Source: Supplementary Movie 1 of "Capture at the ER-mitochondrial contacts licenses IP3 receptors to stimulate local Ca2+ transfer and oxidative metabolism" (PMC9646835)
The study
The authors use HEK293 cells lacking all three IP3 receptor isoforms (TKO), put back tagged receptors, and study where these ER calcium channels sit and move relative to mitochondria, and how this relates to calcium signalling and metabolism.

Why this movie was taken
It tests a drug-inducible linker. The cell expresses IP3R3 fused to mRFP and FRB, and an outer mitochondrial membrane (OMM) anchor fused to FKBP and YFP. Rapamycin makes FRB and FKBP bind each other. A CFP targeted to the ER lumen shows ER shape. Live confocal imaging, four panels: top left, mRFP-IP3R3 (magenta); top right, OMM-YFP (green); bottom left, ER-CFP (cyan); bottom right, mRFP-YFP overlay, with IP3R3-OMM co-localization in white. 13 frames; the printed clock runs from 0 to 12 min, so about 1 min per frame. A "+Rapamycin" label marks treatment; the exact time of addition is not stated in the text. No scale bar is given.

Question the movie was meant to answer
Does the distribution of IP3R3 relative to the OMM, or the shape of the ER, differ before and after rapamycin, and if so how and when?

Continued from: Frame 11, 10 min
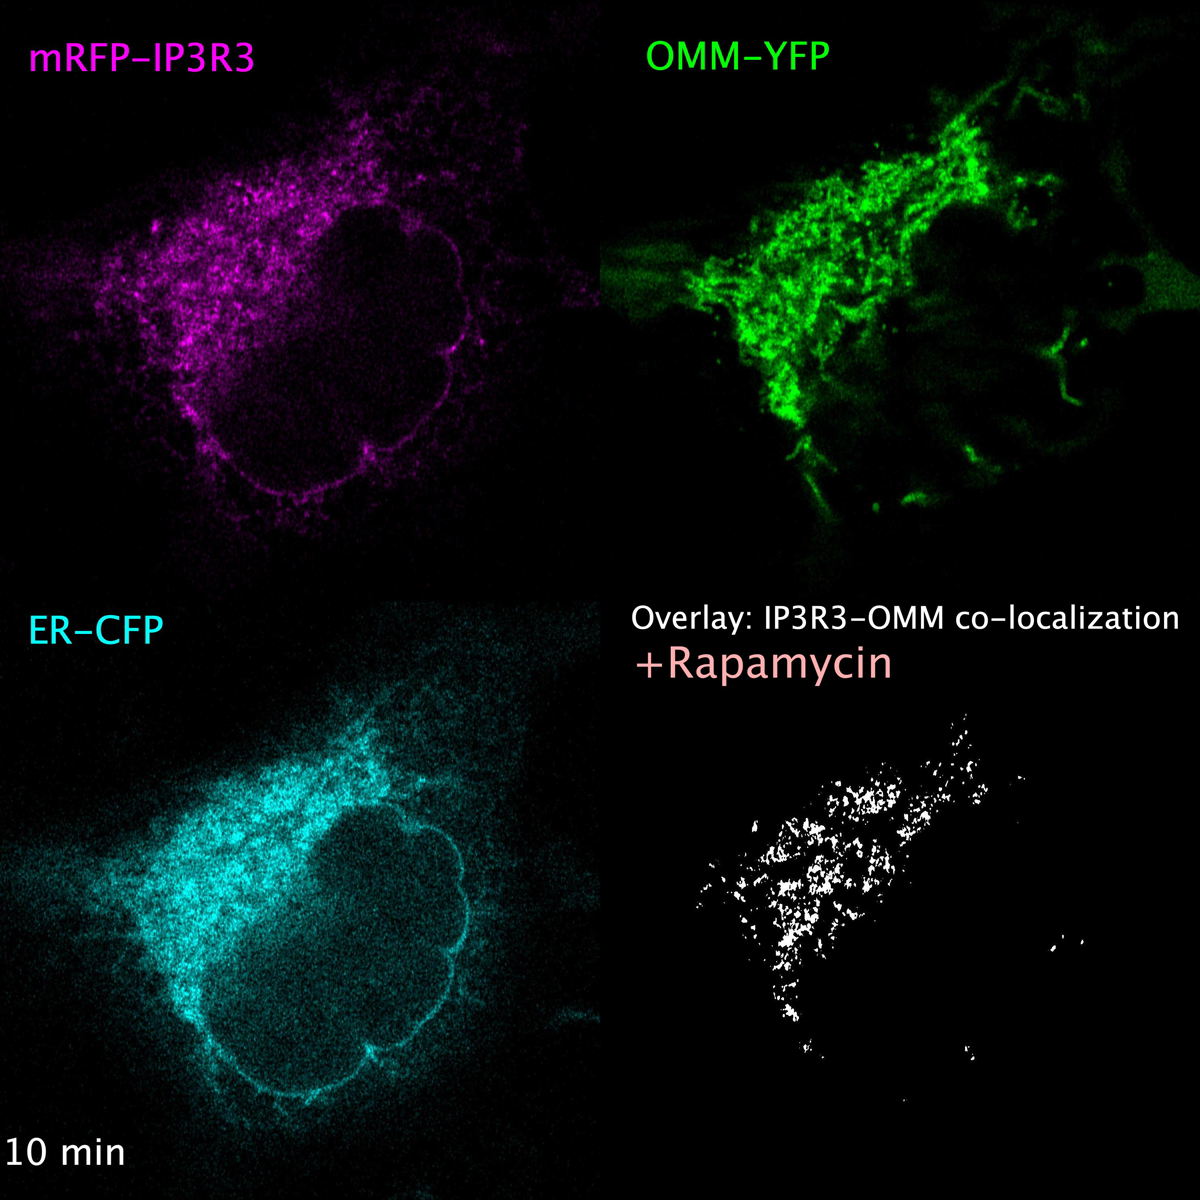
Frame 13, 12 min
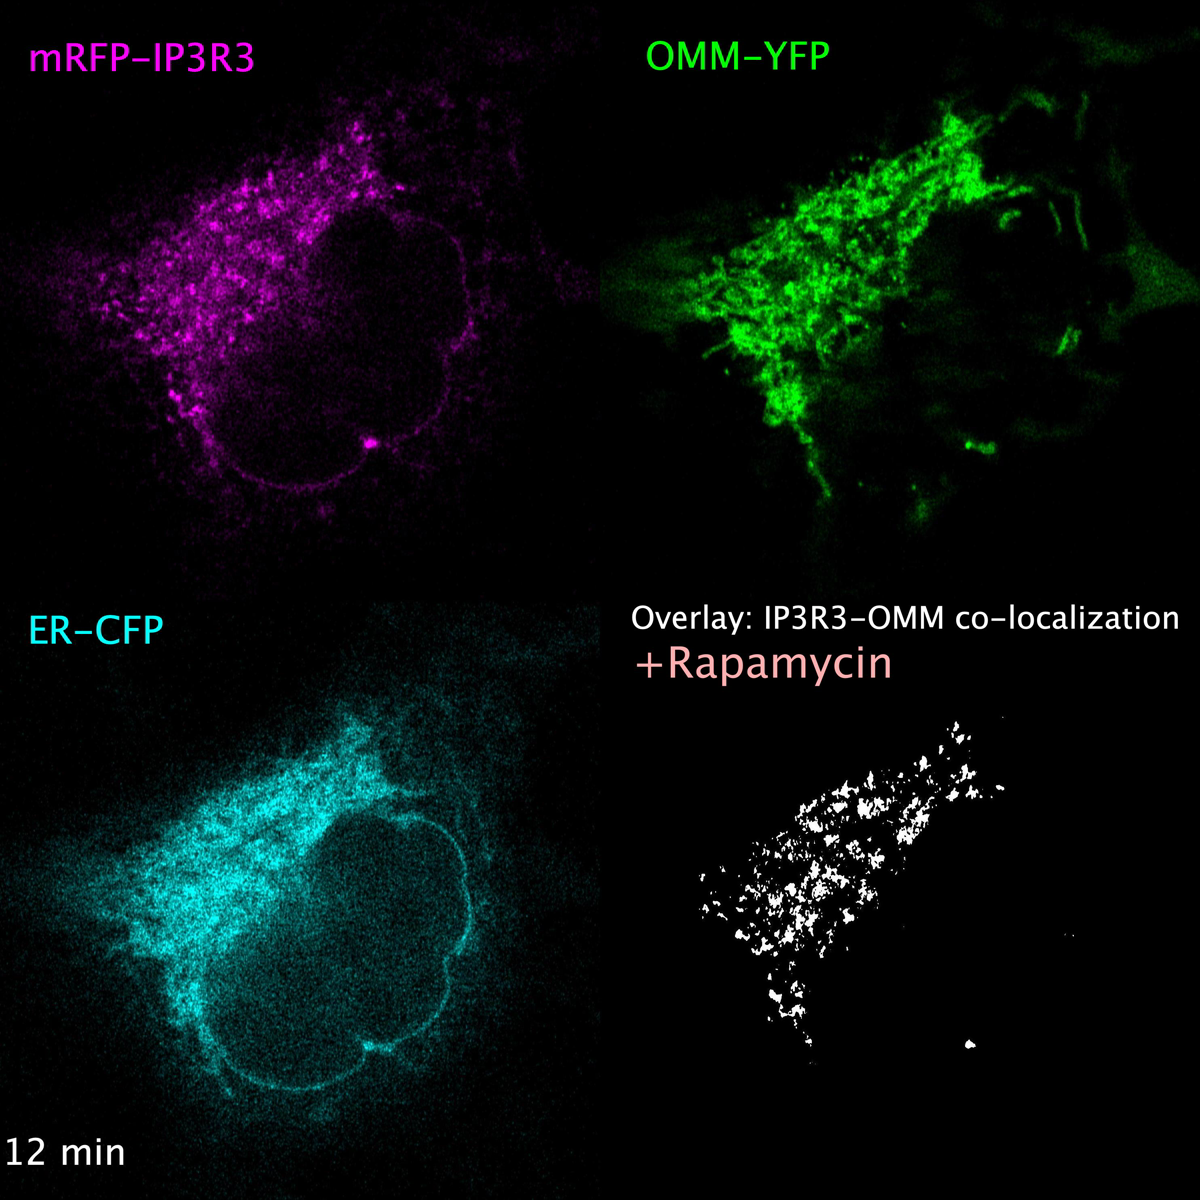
IP3R3 is now visibly concentrated at mitochondria while the ER keeps its form, as expected if the linker traps mobile channels in a continuous membrane. By 12 min the receptor sits in larger, brighter clumps among the perinuclear mitochondria, about 1.65 times as bright over mitochondria-rich spots as in the ER between them, and overlap has coarsened further into patches. ER-CFP stays reticular there, with the same contrast between those regions as at baseline, and mitochondrial area is steady, so crowding alone does not explain the gain. The rise continues to the last frame, so capture has not reached a clear plateau.

The clearest single site is the lower nuclear notch. There IP3R3 condenses at 11 min into a compact spot beside a mitochondrion and by 12 min is nearly twice as bright as at 10 min, while ER-CFP is unchanged. This is true local enrichment, and the notch was there minutes before it. Elsewhere along the envelope IP3R3 looks thinner and dimmer, but the ER-CFP rim weakens too, and their ratio is back at its baseline value, so drainage of this pool is not shown. The likelier source is ER lying between the mitochondria, which holds about a tenth less receptor relative to ER-CFP than at 4 min. The specks by the branched mitochondrion nearly vanish, so capture is uneven.

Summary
IP3R3 channels reside in the continuous ER membrane. Rapamycin should join their FRB tag to FKBP on the OMM, so channels passing within reach of a mitochondrion are held there.

At 0 min IP3R3 follows ER-CFP through the perinuclear cytoplasm and nuclear envelope, and is no brighter at mitochondria-rich spots than between them. Rapamycin is first marked at 2 min, and IP3R3 still looks ER-like at 4 min. From 5–6 min it shifts toward mitochondria, and the bias grows: about 1.2 times as bright over mitochondria-rich spots as between them at 6 min, 1.4 at 8–10 min and 1.65 at 12 min. ER-CFP's own contrast stays near 1.4 throughout. By 12 min IP3R3 sits in coarse clumps among the mitochondria and in a compact spot at a notch in the nuclear envelope. The ER remains an extended network.

The sequence fits progressive trapping of mobile receptors, probably mostly from ER between the mitochondria, where IP3R3 falls slightly relative to ER-CFP. The nuclear envelope is not clearly drained. Drug entry, linker assembly and receptor diffusion could each set the pace; the movie cannot separate them. It reports position, not calcium release or metabolism.

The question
Yes for this cell, with a clear direction. IP3R3 distribution differs: ER-like with fine chance-level overlap through 3 min, borderline at 4 min, shifting from 5–6 min, and distinctly clumped at mitochondria at 12 min. Overlap area roughly triples from 0 to 12 min; mitochondrial area in view rises about a quarter, nearly all before 3 min. The ER keeps its overall network form, with no matching clumps or collapse onto mitochondria, although its nuclear envelope becomes scalloped and local strands shift.

Receptor relocation within the ER therefore explains the change better than wholesale ER remodelling. Causation is less secure: this is one cell, with a short baseline, no vehicle control, moving mitochondria and changing focus. The overlay probably depends on a threshold, and confocal resolution cannot prove contact or exclude small ER changes at contacts.

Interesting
First, the smooth, indented nucleus becomes multilobed from 5–6 min. One notch forms beside a mitochondrion already present before rapamycin, but IP3R3 condenses there only at 11–12 min, while ER-CFP stays constant. Heavy receptor accumulation therefore did not start the notch, though a few early tethers might have; stress, cytoskeletal force or focus could also cause the lobes. I am confident of the shape change in this plane and of the order, and unsure of the cause. Z-stacks with a lamin marker, vehicle and a binding-dead FRB would test this.

Second, captured IP3R3 forms discrete patches although the anchor labels mitochondria extensively, and tubules beyond the nucleus gain little lasting overlap. Capture may be limited to existing ER contacts or to receptor clusters. In earlier work with a general ER-OMM rapamycin linker, bridging began where the organelles were already close (PMC6700175). Confidence is moderate, because the overlay threshold would hide capture where receptor is sparse. Super-resolution with a contact reporter and longer linkers could distinguish these.

Third, capture is detectable about 3–4 min after the label but still rising 10 min after it. In HeLa cells tagged IP3R1 recovers from bleaching with a half-time near 1 min over a spot about 2 µm in radius, with a smaller mobile fraction near the nucleus (PMC5686115). If IP3R3 here behaves alike, local diffusion could meet the onset, and slow or confined receptors could make the long tail. Confidence is low, because gradual drug entry or competition from endogenous FKBP12 could also prolong it, although a rapamycin system with an FRB variant did work in HEK293 cells, which have less FKBP12 than sensory neurons (PMC3844522). Single-particle tracking, photobleaching recovery and a freely diffusing ER-membrane FRB control would help.

